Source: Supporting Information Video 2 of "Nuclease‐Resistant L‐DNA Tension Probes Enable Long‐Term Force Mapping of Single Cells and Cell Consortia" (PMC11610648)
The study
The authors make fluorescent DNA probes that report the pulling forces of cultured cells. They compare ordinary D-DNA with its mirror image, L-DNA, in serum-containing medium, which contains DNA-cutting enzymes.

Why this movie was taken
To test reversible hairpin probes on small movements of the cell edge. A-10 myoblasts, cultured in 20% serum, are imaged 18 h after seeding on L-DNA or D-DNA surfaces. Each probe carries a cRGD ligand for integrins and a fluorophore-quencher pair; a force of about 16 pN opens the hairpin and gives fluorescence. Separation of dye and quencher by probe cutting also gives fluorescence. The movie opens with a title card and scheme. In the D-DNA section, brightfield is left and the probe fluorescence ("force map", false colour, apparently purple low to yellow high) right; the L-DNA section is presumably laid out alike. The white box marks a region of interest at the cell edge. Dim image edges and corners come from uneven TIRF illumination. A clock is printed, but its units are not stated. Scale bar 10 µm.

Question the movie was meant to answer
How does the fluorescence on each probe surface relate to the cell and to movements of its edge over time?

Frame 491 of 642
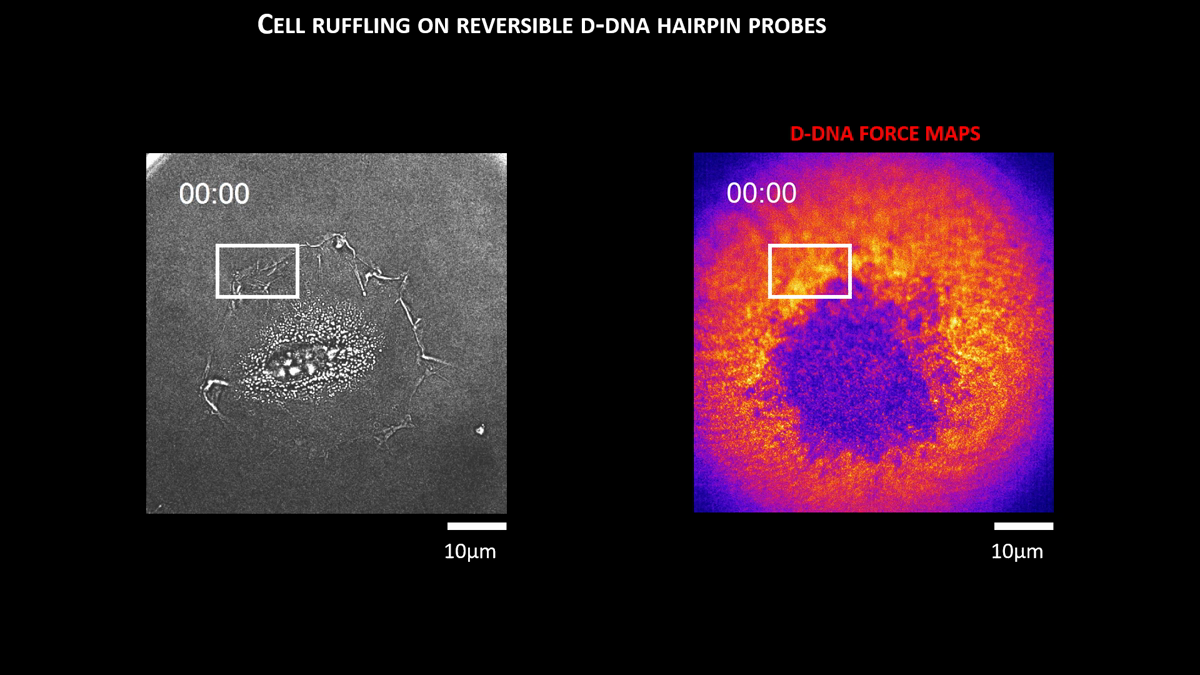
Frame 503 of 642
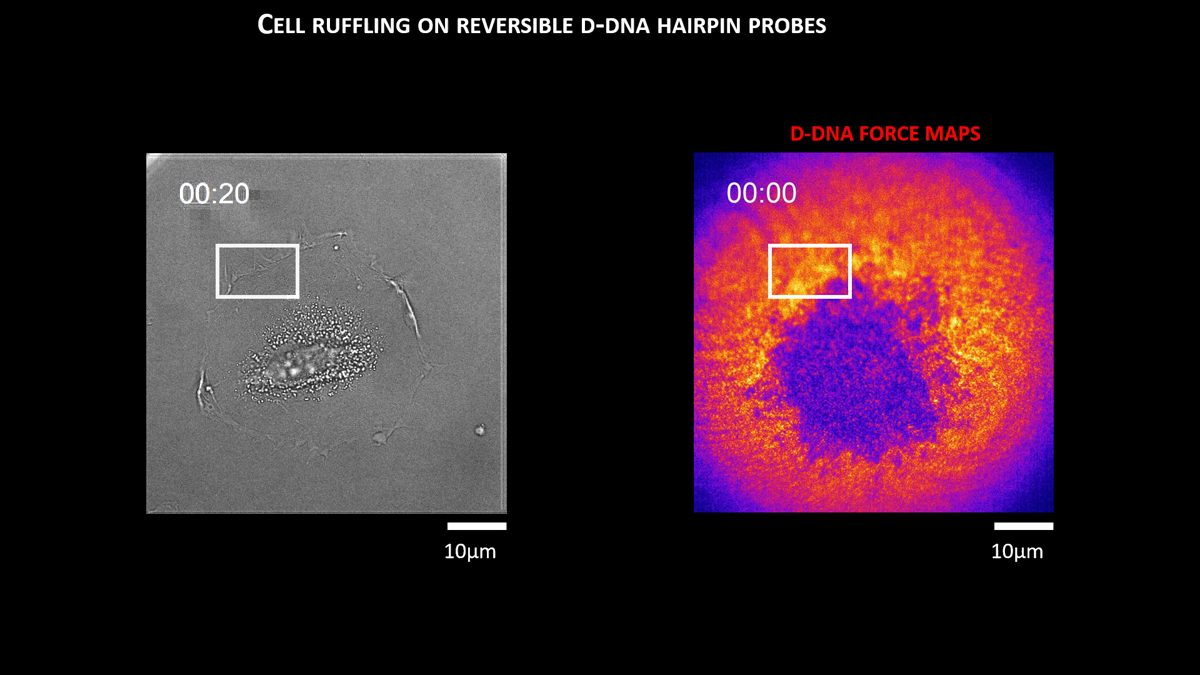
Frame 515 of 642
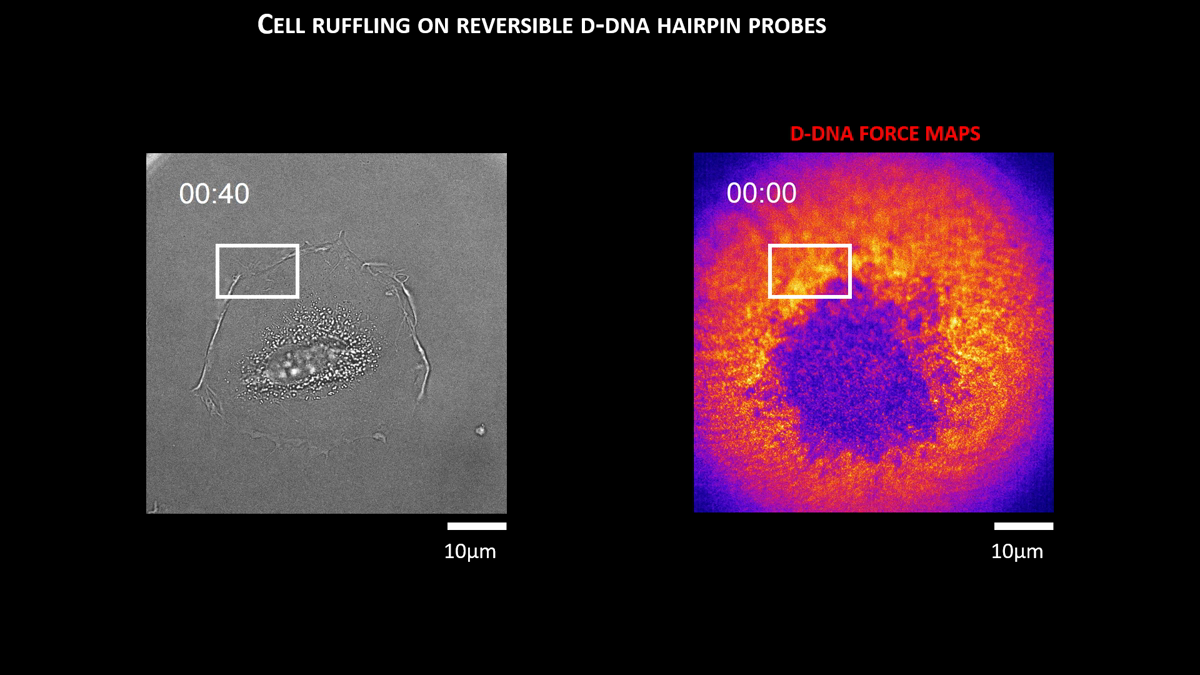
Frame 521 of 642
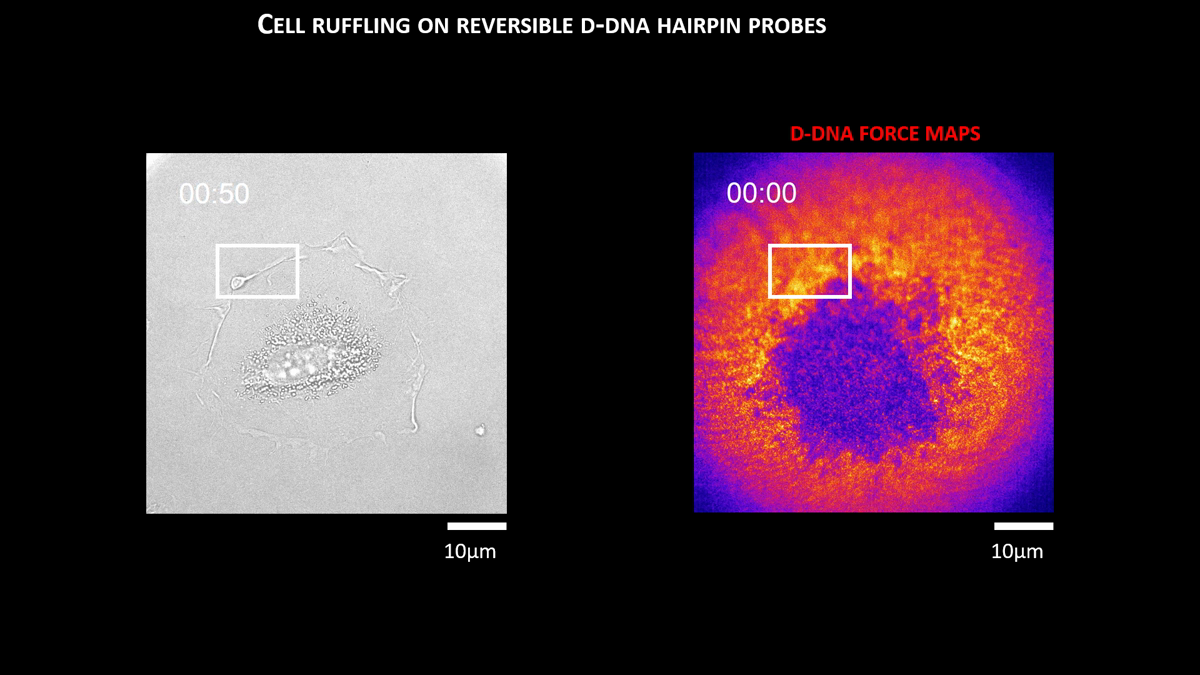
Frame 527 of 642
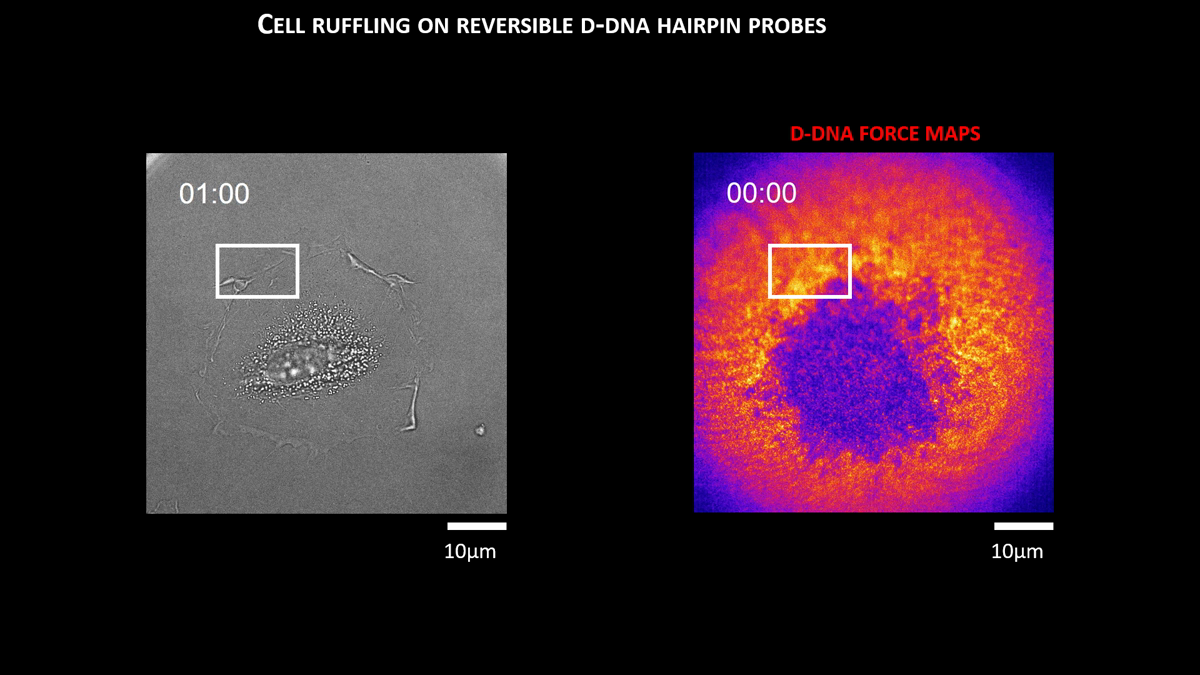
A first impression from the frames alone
The D-DNA imprint reaches the quiet lower margin but stops short of the ruffling upper and side margins, so it may record an older footprint. Seen: the white boxes in the two panels nearly coincide, so the panels can be compared. By eye, the dark area comes close to the low-relief lower margin but ends roughly 4 to 5 µm inside the upper and side margins, where most ruffling occurs. It stays nearly fixed through 01:30. Inference: the imprint may be a memory of where the cell sat earlier. Probe under the long-settled part was shielded from nucleases or stripped, and the lamella later spread upward and sideways over D-DNA already cut and unquenched. Alternatively, medium may reach probes under a loosely attached ruffling lamella but not under the flat lower part. The notes saw the gap but did not link its asymmetry to ruffling.

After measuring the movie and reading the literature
Dark patch under cell offset from ruffling edge
In the one cell filmed on ordinary DNA, the dark patch under the cell stops well inside the upper and right ruffling edges but reaches the quiet lower edge; why is untested, and an alignment error between the two pictures is not fully excluded.

What cannot be settled comes first. No landmark registers brightfield to fluorescence, nothing before 18 h was filmed, and one D-DNA cell was measured. Fig. S8c, labelled a repetition, looks like the same cell.

On D-DNA the cell sits over a dark, ragged patch in a bright field. I traced the margin and found where illumination-corrected fluorescence falls halfway to the dark core. The patch stops 36 px inside the upper margin and 40 px inside the right margin, but only 14 px inside the left, and passes the lower margin by about 8 px. The lower margin is the quietest. Gap width follows edge activity (rho 0.66), although the left side ruffles and has a small gap. The right gap falls to 17.5 px at a looser threshold. So the reader's asymmetry is there, only partly matches ruffling, and is wider than the 4-5 µm estimated. The movie bar gives 6-7 µm; the figures suggest that the bar is twofold wrong. The dark edge stays fixed through the movie.

Alignment is the chief danger. An error of 10 px leaves the asymmetry (rho 0.56) but nearly removes the lower crossing. Equalising the gap needs about 25 px and brings rho to 0.23. L-DNA adhesions near their cell's lower and right margins suggest a smaller error, but the central L-DNA glow is offset from the granules in the direction that would help the artefact.

The cause is inferred. The L-DNA cell also has a dark zone, 0.62 of its surround, where nucleases should not act. That makes shielding alone less likely and loss of the dye-bearing ligand strand more plausible. Its dark zone passes the quiet left margin by 10-15 px (rho -0.51, p 0.043), near the alignment error, with some sectors contrary. The rival that the lamella brightens the surface now gains from a 9.8% rise at the right rim and 5.1% above, but the ruffling left rim rises only 3.0%, like the quiet lower rim.

The paper shows the imprint in Fig. 3c and S8c, and the text read does not discuss it. The nearest known result, PMC5109487, already treats fluorescence loss under cells as a time-integrated record of integrin pulling. What remains is one cell's unequal gap. A footprint of earlier contact is my best guess at about 40%. Imaging from seeding with a bead visible in both channels and a second unquenched dye would decide it.

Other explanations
1. Misregistration or tracing error, about 25%. For: no shared landmark; hand-traced left margin; the lower margin is faint and a thin lamella could lie further out; by eye the central L-DNA glow is centred left of and below the brightfield granules by about 25 and 10 px, the same direction as the shift that would equalise the D-DNA gap. Against: that shift would put the L-DNA right-hand adhesions, now peaking 3 px inside the margin, well outside the cell; L-DNA lower and right adhesions peak about 3 px inside, upper 10-15 px inside, suggesting 5-10 px of error. This assumes adhesions lie inside the margin and that both sections share one alignment.
2. Present-day brightening under the ruffling lamella by tension, membrane-bound nuclease or medium access, about 25%. For: right rim +9.8%, upper +5.1%, above the far surround; contact DNase brightening surface DNA is known in macrophages. Against: ruffling left rim rises only 3.0%, like the quiet lower rim; the boundary does not move.
3. TIRF optics or cell-body shadow, about 5%. Against: the dark area is larger than the granular body and of different shape.
4. Illumination, under 5%. Against: fitted centre (176,184) is near the panel centre and the asymmetry remains after correction.

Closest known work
Nearest: PMC5109487 (passages opened). RGD tension gauge tethers lose fluorescence under cells, in streaks and homogeneously, as a time-integrated map; an RGD-null control at 2 h excluded nucleases. Same: cells leave a lasting dark record by removing dye. Differs: duplex tethers, no serum-cut bright surround, no comparison with a ruffling margin. Left as new: only the unequal gap relative to edge activity, in one D-DNA cell.
PMC10360067 (passages opened): three-strand hairpin probes degrade or disassemble, with internalised signal. Same: loss of similar probes. Differs: no footprint geometry.
PMC13649258 (passages opened): quenched surface DNA brightens under macrophages by membrane DNaseX. Same readout of cutting; brightens under cells, different cell type.
PMC10147940 (abstract opening only): ruptured tethers delivered to cells as a force history.
PMC11610648 (source, opened): shows the image without this analysis.

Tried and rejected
White boxes as proof of registration (drawn overlays). Rigid shift to equal gaps: (12,-22) is best but is hard to reconcile with the L-DNA right-hand adhesions; not excluded. Illumination as cause. First automatic margin trace on the D-DNA left side (followed granules). Fig. S8c as independent repeat. Movies 1 and 3 as replicates. Movement of the dark edge (none found; there is no positive control for edge movement, though the same frames do show rim brightening). My first draft said the crossing of quiet margins in both cells disproved rivals; the shift test shows that crossing is within alignment error, so it is withdrawn.

